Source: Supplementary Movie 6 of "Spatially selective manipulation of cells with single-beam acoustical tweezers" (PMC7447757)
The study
The authors build miniature ultrasound tweezers (about 45 MHz). Spiral electrodes on a piezoelectric plate create a focused acoustical vortex: a quiet centre surrounded by a high-pressure ring. They test these on human breast cancer cells (MDA-MB-231) under an inverted microscope.

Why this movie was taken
It belongs to the tests of the force the tweezers exert on a cell. Cells are in a liquid-filled chamber 38 µm high. A motorised XY stage moves the chamber relative to the trap. There are two parts, shown in sequence: first Tweezer 3, driven at 0.5 nm acoustic displacement; then Tweezer 1, at 0.9 nm. The cell used for the force measurement was 12 ± 1 µm in diameter. Four triangular marks on the glass show the vortex centre. No fluorescent marker is mentioned for this movie. Playback is real time; text cards are included. No scale bar or frame interval is given for this movie.

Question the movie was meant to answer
How does a cell targeted by the tweezers behave when the chamber is moved fast, and up to what speed can it be held?

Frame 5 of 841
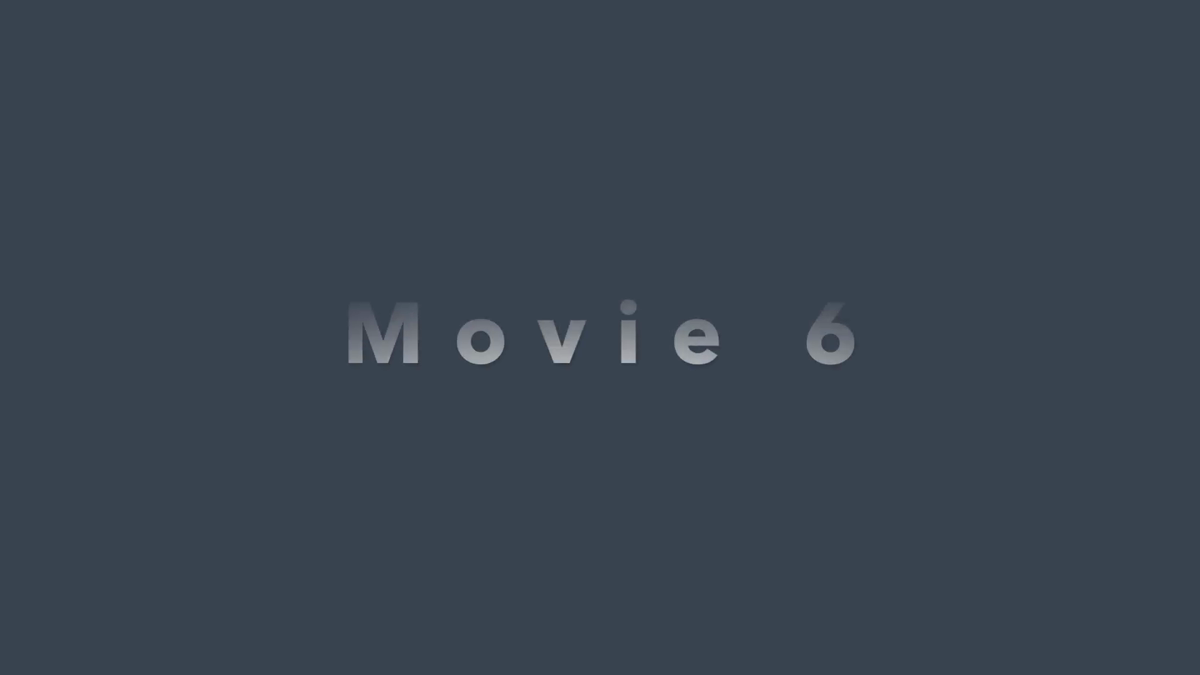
The system is a single MDA-MB-231 breast cancer cell suspended in liquid and held by sound. In culture these cells spread and crawl by integrin adhesions and actin, but a cell that has not attached to a surface rounds up, and its cortex and membrane tension keep it close to a sphere about 12 µm across. Such a cell is slightly denser and stiffer than the medium, so it scatters ultrasound and is pushed away from high pressure. In the vortex, the high-pressure ring should therefore act as a wall that keeps the cell in the quiet core.

The experiment sets that wall against viscous drag. As the stage carries the chamber and its liquid past the fixed trap, the liquid pulls on the cell in proportion to speed, and more strongly because the 38 µm ceiling and floor are close. The cell should stay at the centre until drag exceeds the greatest trapping force, so the escape speed measures that force. Any lasting adhesion to the glass would add to the load and confuse the reading.

No cell is visible yet: this frame holds only the movie's title, so the cell's shape, attachment and trapping state are still unknown.

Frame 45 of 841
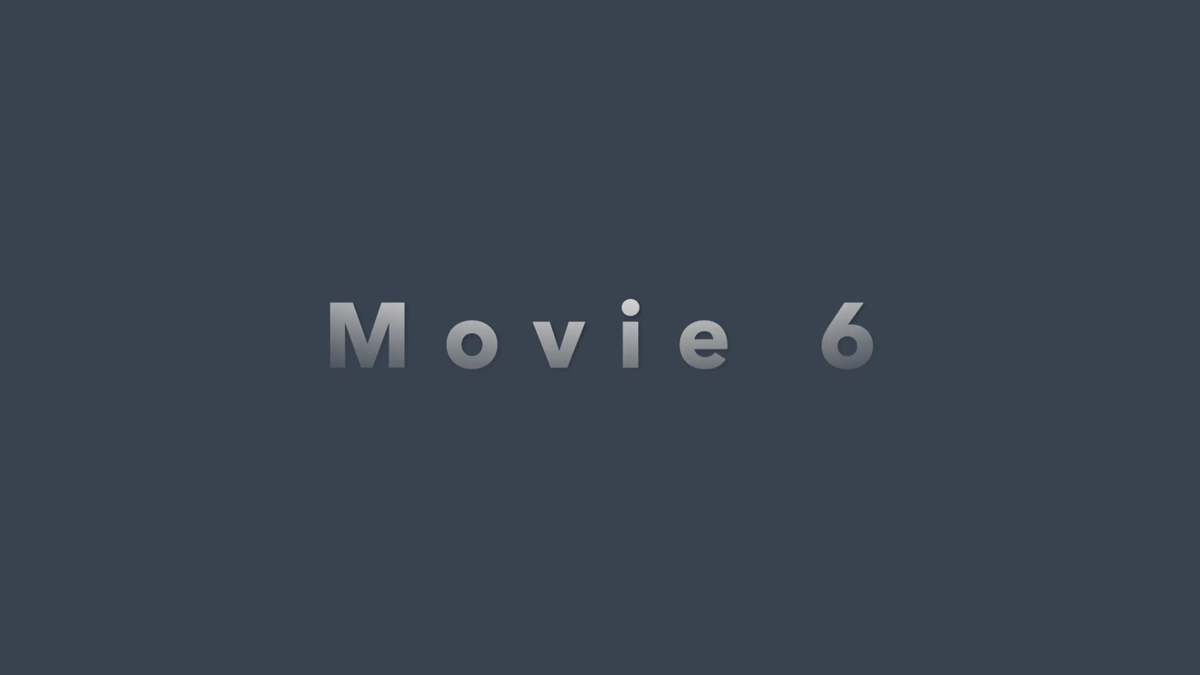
The cell has still not come into view: this whole interval is the title card fading in and out, so it shows nothing about the cell's shape, attachment or hold in the trap, and the earlier expectations stand untested.

Once the chamber appears, two signs will matter most. A rounded, smooth-edged cell that stays between the triangular marks while neighbouring cells or debris sweep past would show that sound is holding it against drag, because untrapped objects travel with the chamber. A cell stuck to the glass by adhesions would instead move with the chamber and leave the marks. If the trapped cell sits off-centre during fast motion, that offset would probably reflect drag pushing it toward the high-pressure ring until the restoring force balances it, rather than crawling, since MDA-MB-231 cells in other work migrate over minutes to hours, far slower than a real-time stage movement.

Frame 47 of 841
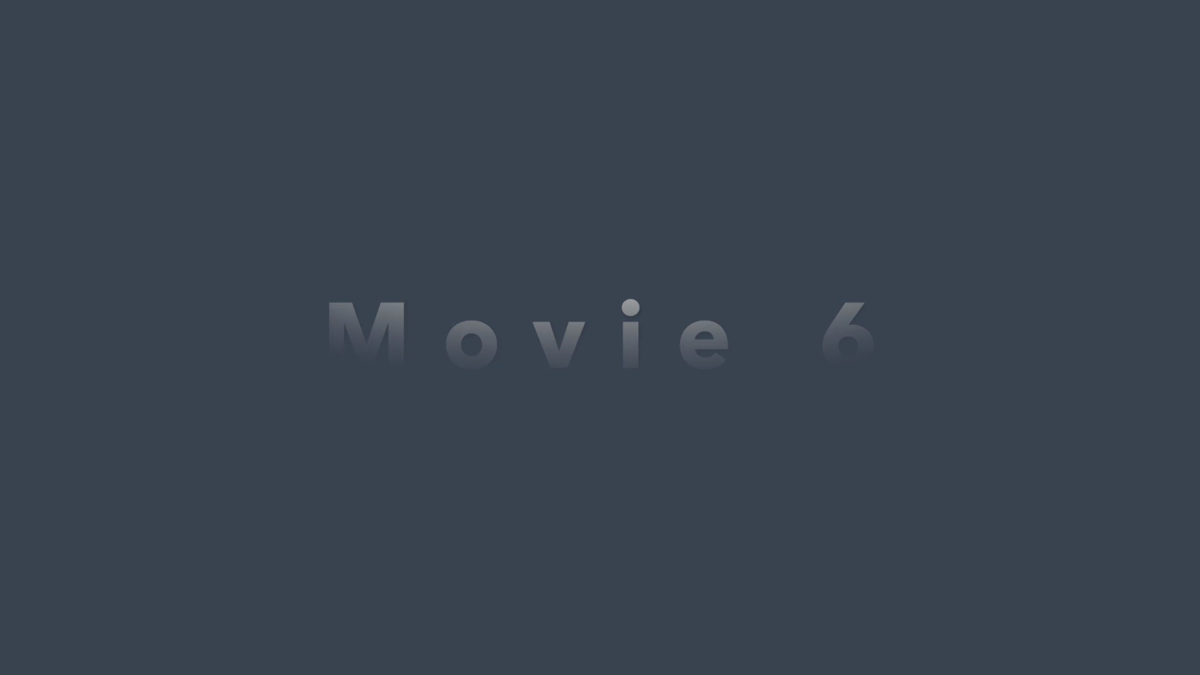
The cell is still out of view: only the title card fades over these two frames, so nothing can yet be said about its shape, its attachment to the glass or its hold in the trap. The fading carries no biological information, and the earlier expectations remain untested.

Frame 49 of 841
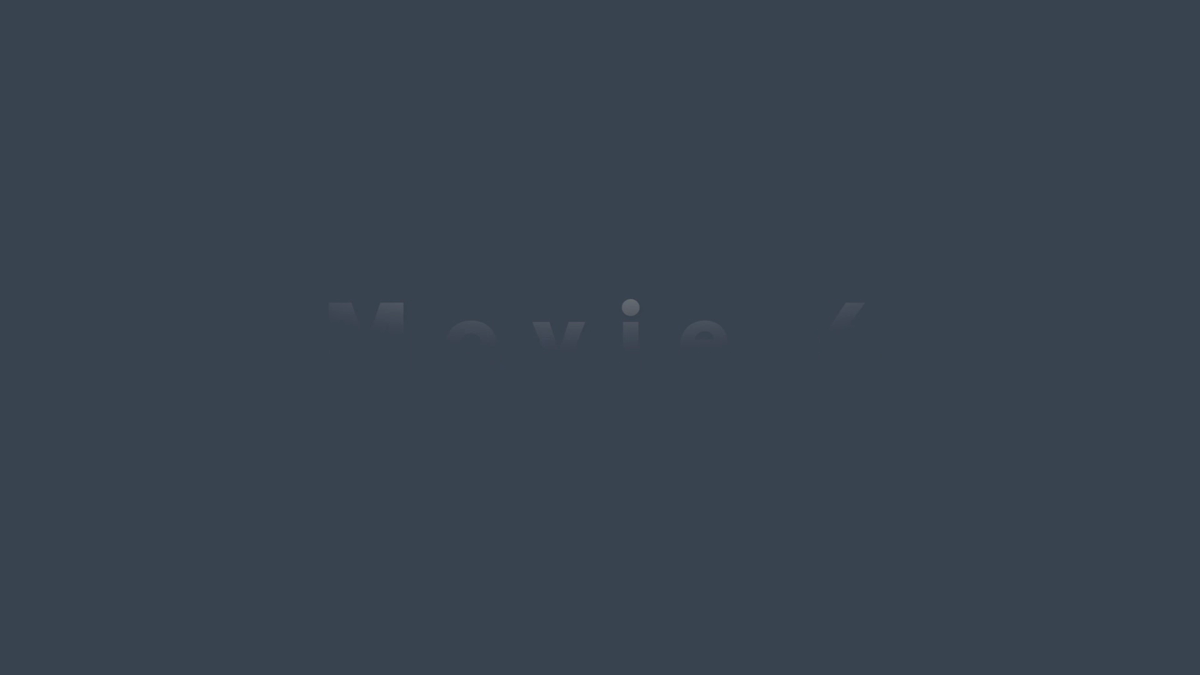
The cancer cell has not yet appeared: the title card is still fading out, with no chamber, triangular marks or cells in view. This interval therefore adds nothing about whether the cell is rounded and free of the glass, or how firmly the vortex holds it against drag, and the earlier expectations stand neither supported nor weakened.

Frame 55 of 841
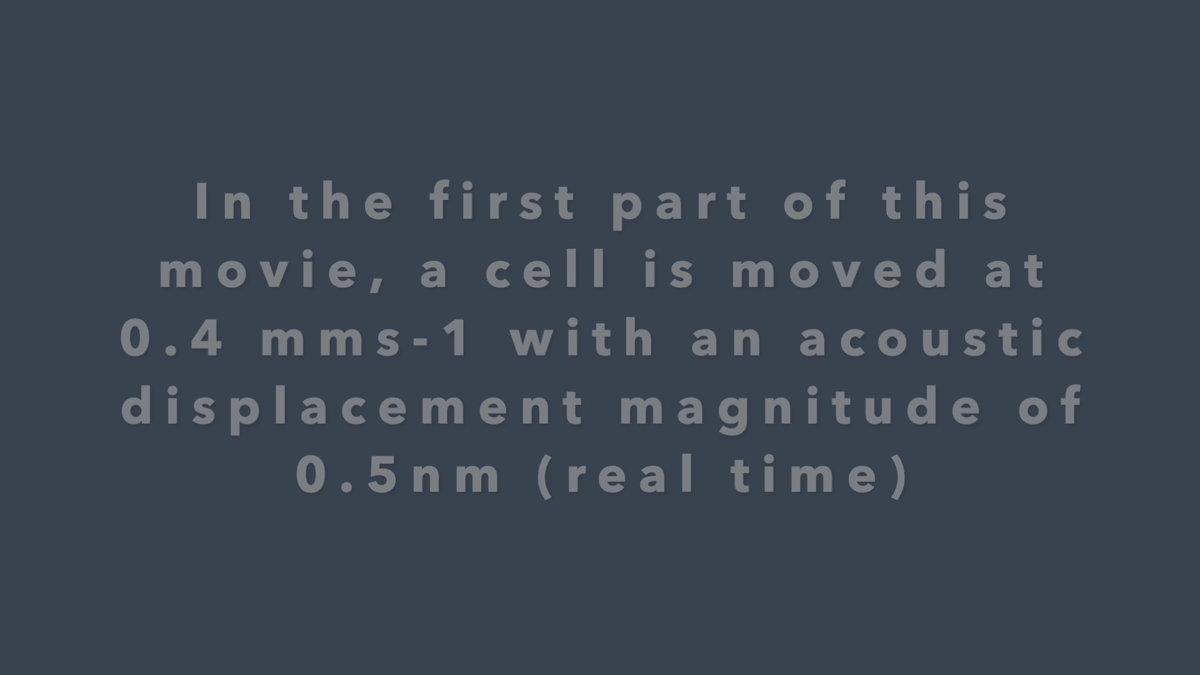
The cell is still out of view, but the card now gives the load it will face: 0.4 mm/s at 0.5 nm acoustic displacement, in real time. That is about 33 cell diameters per second, vastly faster than crawling, so any such motion relative to the liquid must be imposed on the cell.

Assuming water-like medium, Stokes drag on a 12 µm sphere at this speed is roughly 45 pN, and the nearby floor and ceiling would raise it, so the trap must supply at least that much. Spread over the cell surface, this is only about 0.1 Pa of viscous stress. Cortical tension measured in other rounded cells resists far larger stresses, so drag alone should displace this cell without visibly deforming it. Inertia is negligible at this scale, so the cell should shift almost at once when the stage starts, stops or reverses. None of this has been seen yet.

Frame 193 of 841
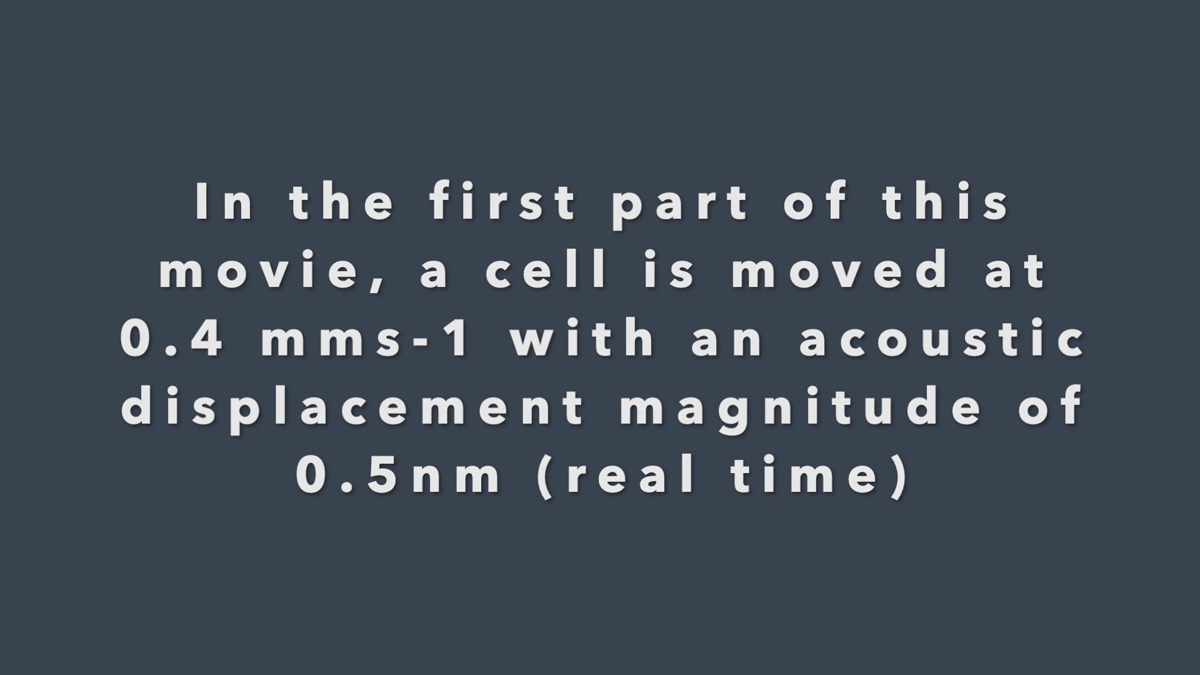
The cancer cell is still out of view. The card stating 0.4 mm/s and 0.5 nm simply brightens, holds and begins to fade, so the movie still shows nothing of the cell's shape, its freedom from the glass or its grip in the vortex. The card says the cell "is moved" at this speed, which suggests the trap holds it against the drag estimated earlier, but that is the authors' statement and not yet something seen here. The earlier expectations remain untested.

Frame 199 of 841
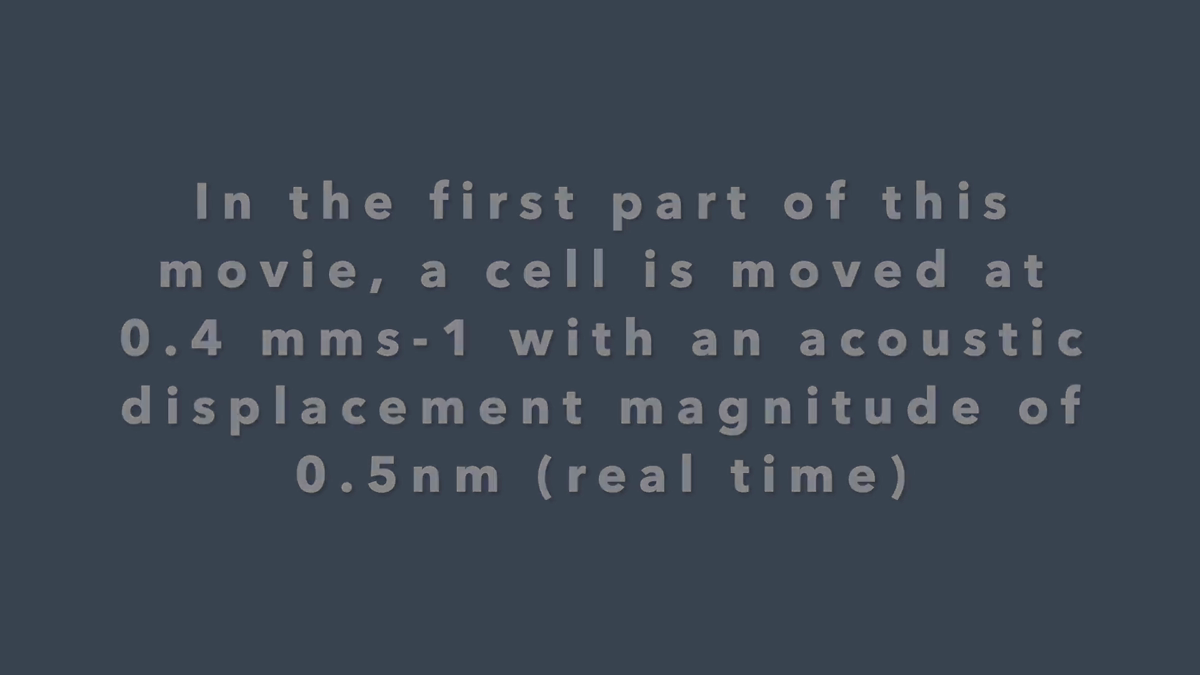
The cancer cell has still not come into view: only the card announcing 0.4 mm/s at 0.5 nm fades over these few frames, with no chamber, triangular marks or cells behind it. The interval therefore says nothing about whether the cell is rounded and free of the glass, or whether the vortex can hold it against the drag, and the earlier expectations stand neither supported nor weakened.

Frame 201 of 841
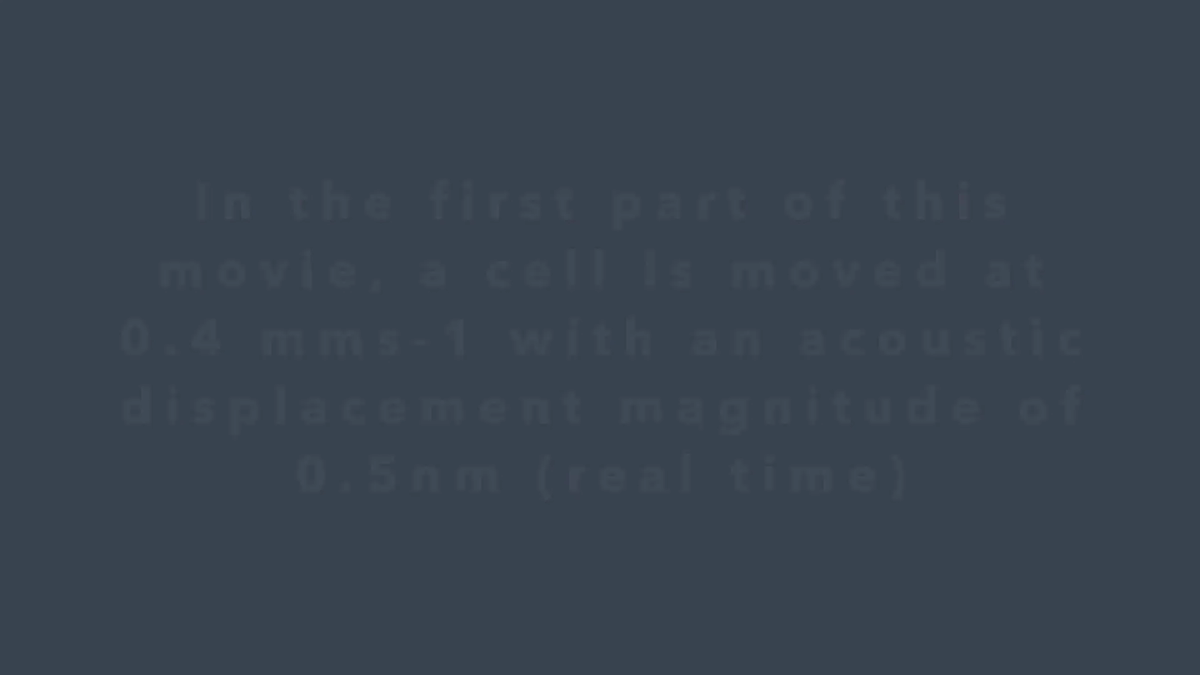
The cancer cell is still out of view: the card announcing 0.4 mm/s at 0.5 nm has now faded almost completely, and neither the chamber nor the triangular marks have appeared behind it. This interval therefore shows nothing about the cell's shape, its freedom from the glass or the vortex's grip on it, and the earlier expectations about drag and trapping remain untested.

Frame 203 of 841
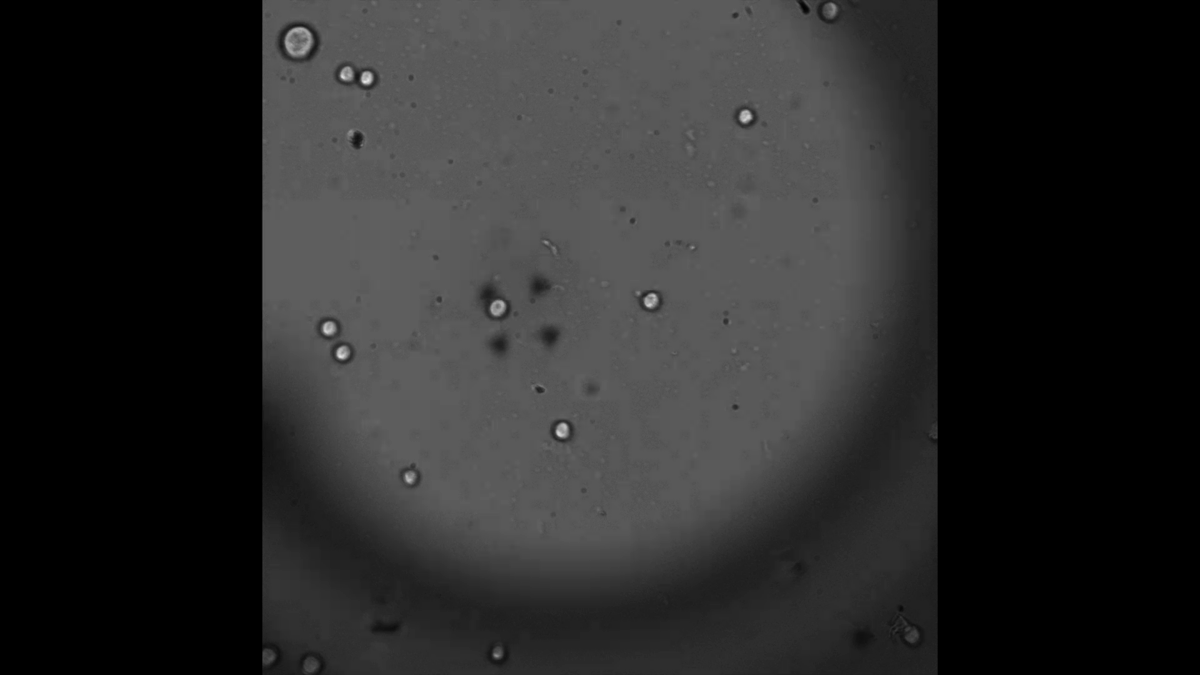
The cancer cells are now in view, and they are rounded, with smooth, bright bodies and no spread lamellae. This fits the expectation of cells that have lost or not yet formed broad adhesions, so cortical tension sets their shape. A round outline does not prove that they are free of the glass, since a weakly stuck cell can look the same. About a dozen cells are scattered singly or in pairs; one is clearly larger, and one near the marks has a small bump on its edge, perhaps a bleb or attached debris.

One cell lies among the four marks, close to one of them and roughly a cell diameter from the vortex centre. It is probably the target, either not yet drawn in or displaced by drag, but a single view cannot separate these or show whether sound is on. The neighbours now provide the reference: if the chamber moves, they should sweep past while a trapped cell stays.

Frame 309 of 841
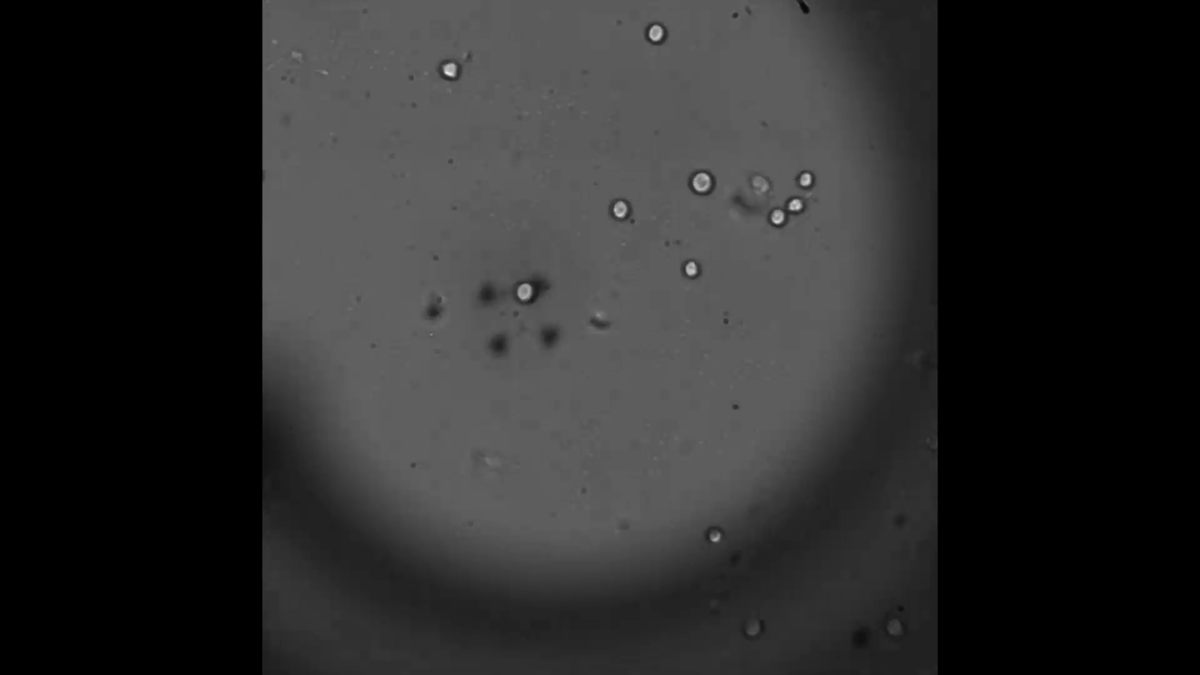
The target cell is captured almost at once: it jumps about one and a half cell diameters between the first frames, while the chamber is nearly still and the closest neighbours also shift by up to a diameter. The sound has probably just come on. From then on the target stays within a fraction of a diameter while debris and most neighbours sweep past, first one way and then another. That separation shows it is free of the glass and held by sound against drag. Its outline stays round, as expected if cortical tension easily withstands this viscous load.

The cell sits beside one mark rather than midway between all four. The offset persists in a nearly still chamber and when the motion changes direction, so the true trap centre is more likely slightly misaligned with the marks than the cell dragged aside.

The neighbours are not perfectly passive. One cell about seven diameters away keeps nearly the same distance from the target while debris beside it is carried off, and is swept away only when the chamber speeds up. It was probably held in a weaker outer ring of the vortex; such secondary rings can trap particles in related tweezers (PMC6461452). Selectivity here therefore means a much stronger hold at the core, not silence elsewhere.

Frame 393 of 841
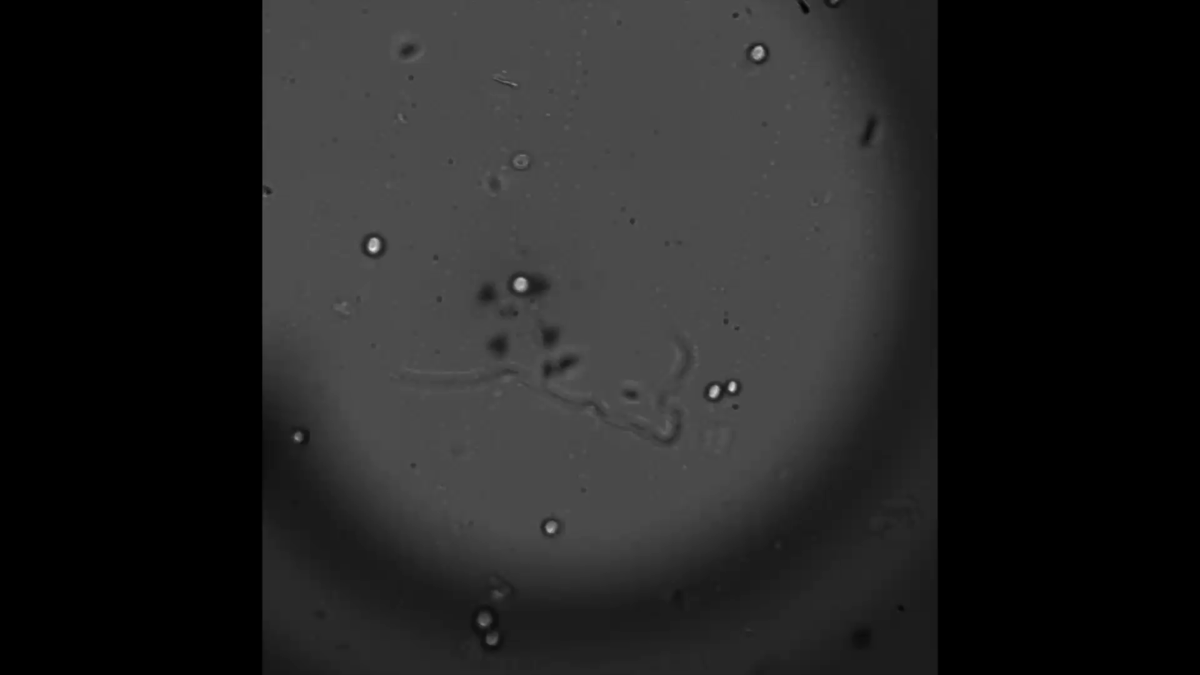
The trapped cell keeps its place against sustained motion of the chamber, almost all in one direction, and holds its round outline. The trap also stays selective: a single neighbour passes within about two cell diameters, neither displacing the target nor being visibly deflected, so at this speed drag dominates the field outside the core.

A touching pair of rounded cells, with pale debris beside it, turns by about 65° as one unit while passing about four diameters away, most of it at closest approach. Another pair that passes more than ten diameters away keeps its orientation. The cells of the turning pair probably adhere to each other, and the outer field, streaming or flow disturbed by the trap may have twisted them; since the closer single cell went by undeflected, any such effect is weak.

The chamber then moves nearly twice as fast for a moment, still without loss, slows and stops. As it does, the target shifts by about a quarter of a diameter against the former flow. This fits relaxation as drag falls, like a spring unloading. Since the shift takes it farther from the marks' midpoint, drag does not explain its standing offset, which supports trap misalignment.

